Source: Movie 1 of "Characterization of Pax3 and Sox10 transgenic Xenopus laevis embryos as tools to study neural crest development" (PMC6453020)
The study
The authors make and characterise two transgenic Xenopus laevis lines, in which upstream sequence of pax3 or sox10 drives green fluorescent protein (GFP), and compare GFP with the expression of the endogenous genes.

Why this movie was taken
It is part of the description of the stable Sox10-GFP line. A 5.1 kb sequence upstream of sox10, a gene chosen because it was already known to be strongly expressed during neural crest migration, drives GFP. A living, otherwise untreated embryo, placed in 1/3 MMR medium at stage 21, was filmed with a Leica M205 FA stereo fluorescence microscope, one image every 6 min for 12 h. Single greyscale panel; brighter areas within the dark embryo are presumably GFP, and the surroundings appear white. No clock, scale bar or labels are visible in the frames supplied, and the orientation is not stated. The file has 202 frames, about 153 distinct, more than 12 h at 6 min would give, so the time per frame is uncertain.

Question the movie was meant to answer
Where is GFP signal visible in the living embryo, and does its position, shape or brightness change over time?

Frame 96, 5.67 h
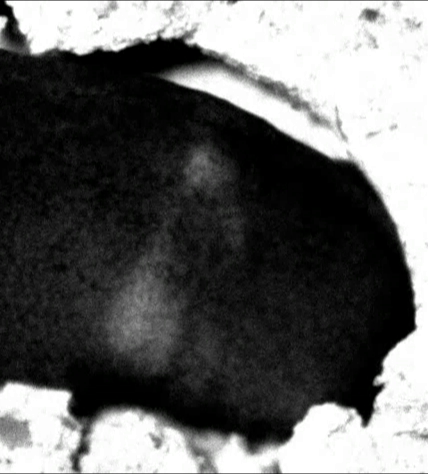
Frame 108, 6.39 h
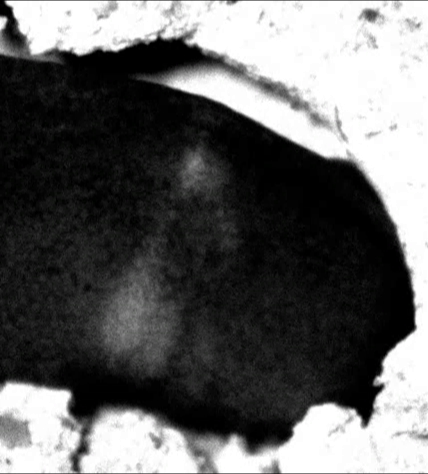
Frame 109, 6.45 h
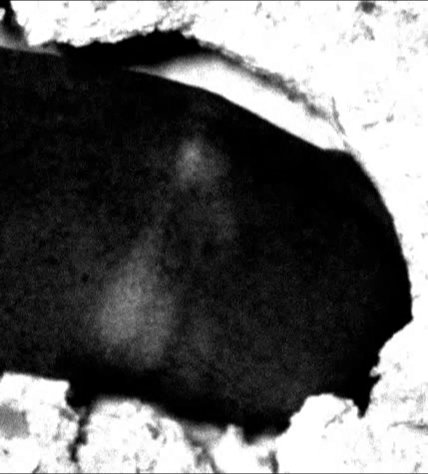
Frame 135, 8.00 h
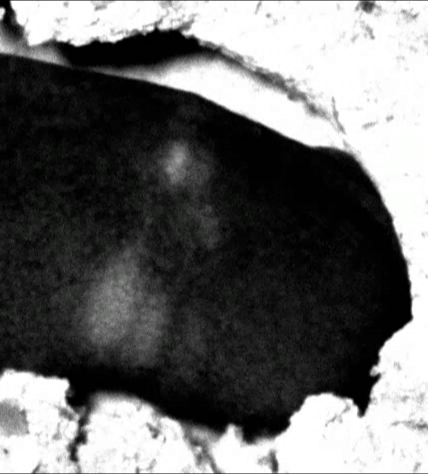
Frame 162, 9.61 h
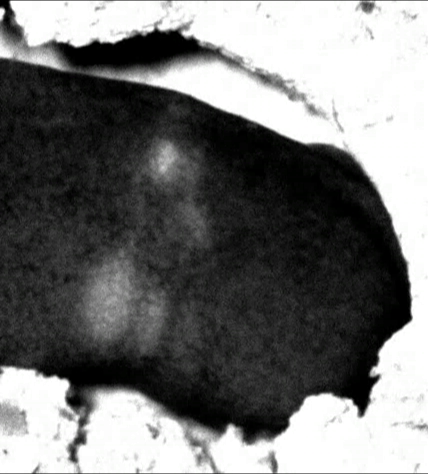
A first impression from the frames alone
The dorsal spot may be two populations: a new bright core at its trunkward edge and an older dim halo that lines up with the crescent. Seen in frames: at 4.1 to 5.1 h the spot is fairly even and rounded. From about 5.7 h a brighter core forms off-centre toward the trunk, and a dim halo persists on the snoutward side. By about 8.5 to 9.9 h the halo and crescent form a nearly continuous faint column, from which the core stands apart. Established: the otic placode expresses sox10, and cranial crest and ganglia lie beside it. Inference: the early spot may be mainly crest or ganglion precursors, with otic reporter emerging behind it. The fivefold brightening would then be a change of tissue as well as an increase in one tissue. One population with a thick bright part is an alternative.

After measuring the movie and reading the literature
Dorsal spot sharpens; a second tissue is unproven
In one frog embryso-style recording of glowing neural crest, a bright spot on top of the head brightens about twofold together with its dim snoutward shoulder, only somewhat faster in its middle, and the movie cannot show whether a second tissue is involved.

No tissue marker, section series or cell tracking accompanies this movie, so whether the dorsal spot holds two tissues cannot be tested here. There is one movie of one embryo.

What is seen: a bright spot dorsally, a stalk to the branchial arch mass, and a faint crescent below and towards the snout. Late frames do show a bright core with a dim snoutward shoulder in line with the crescent; the shoulder is brighter than the matching trunk-side point in 95 of 106 distinct frames. The brightest lump moves from the ventral to the dorsal part of the spot around frames 87-93, and the spot later narrows from about 35 to 30 pixels.

The shoulder is not simply left behind. From frames 70-81 to 190-201, core, shoulder and crescent rise 2.2, 1.9 and 2.6 times in displayed grey. The core does outpace the shoulder: their ratio falls from 0.55 to 0.43. An early image scaled up explains 83-93% of later images, and the excess is dorsal or central, not at the trunkward edge.

Is the core new and further back? Its position in the spot is stable (within 5 pixels in 105 of 106 frames), but an injection test showed this measure to be weak. A better one is the distance to the crescent. Injected trunkward cores lengthen it to 34-43 pixels; in the movie it shortens from 33 to 28. The crescent also fills in, so this is not decisive, and the distance to the shoulder's outer edge grows by about 3 pixels, against my reading. The arch mass, measured the same way, clearly splits.

The simplest account, at about 55%, is one domain that brightens, most in its middle and dorsal part, while its stalk thins. A second population is left at about 20%.

The tissue is uncertain too. Fig. 5 puts the otic arrowhead by this spot, but Fig. 6D,E show the strongest dorsal GFP at the neural tube, labelled crest, with a weak or nearly blank otic vesicle. The dark oval below the spot fits the otic position in Fig. 6A. This is inference.

Spot, column and crescent are already visible in Fig. 5E, and the text says otic expression is only partly reproduced. Zebrafish sox10 reporter lines also differ in otic strength. Only the timing in one embryo is left as new, so the score is low.

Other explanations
1. Two populations, with a later otic core behind an older crest/ganglion halo (first reader). For: lump takeover at frames 87-93, falling halo/core, growing edge distance, authors' otic arrowhead. Against: halo also nearly doubles, excess is dorsal/central rather than trunkward, crescent distance falls. About 20%. 2. One population condensing towards its middle. For: narrowing and loss at the ventral-trunkward foot. Against: halo brightens too; cells cannot be followed. About 15%. 3. Display scaling, scatter and pigment texture make the core/halo look. For: background clipping near frames 58-81, few-pixel lumps. Against: the fall in halo/core uses a matched background and is gradual over 90 frames. About 10%.

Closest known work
PMC6453020 (opened, source) is nearest: same line, same layout of spot, column and crescent in Fig. 5E. What is left as new is only the timing (lump takeover at frames 87-93, slow fall of halo/core) in one embryo. PMC2601039 (opened at passages): zebrafish sox10 reporters label ear and crest, and the -4.9 kb line is described as unique in reduced otic GFP; other species, not this spot. PMC6547707 (opened at passages): endogenous Xenopus sox10 in otocyst and crest streams; no reporter. PMC4291570 (opened at passages): anterior branchial crest passes caudal to the Xenopus otic vesicle; no GFP line.

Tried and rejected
Two-Gaussian fits beat one at every time point, also at frames 24-64 before the claimed onset, with unstable second components; no evidence either way. Ratios centred on the brightest pixel jumped at frames 86-98 because the peak hopped between lumps; replaced by registered regions. The step near frame 88 in the first kymograph came from my row band following that hop. My earlier argument from a stable peak position is downgraded: the injection test shows registration hides most of a trunkward shift. My earlier 'near-constant' halo/core is withdrawn: it falls steadily.

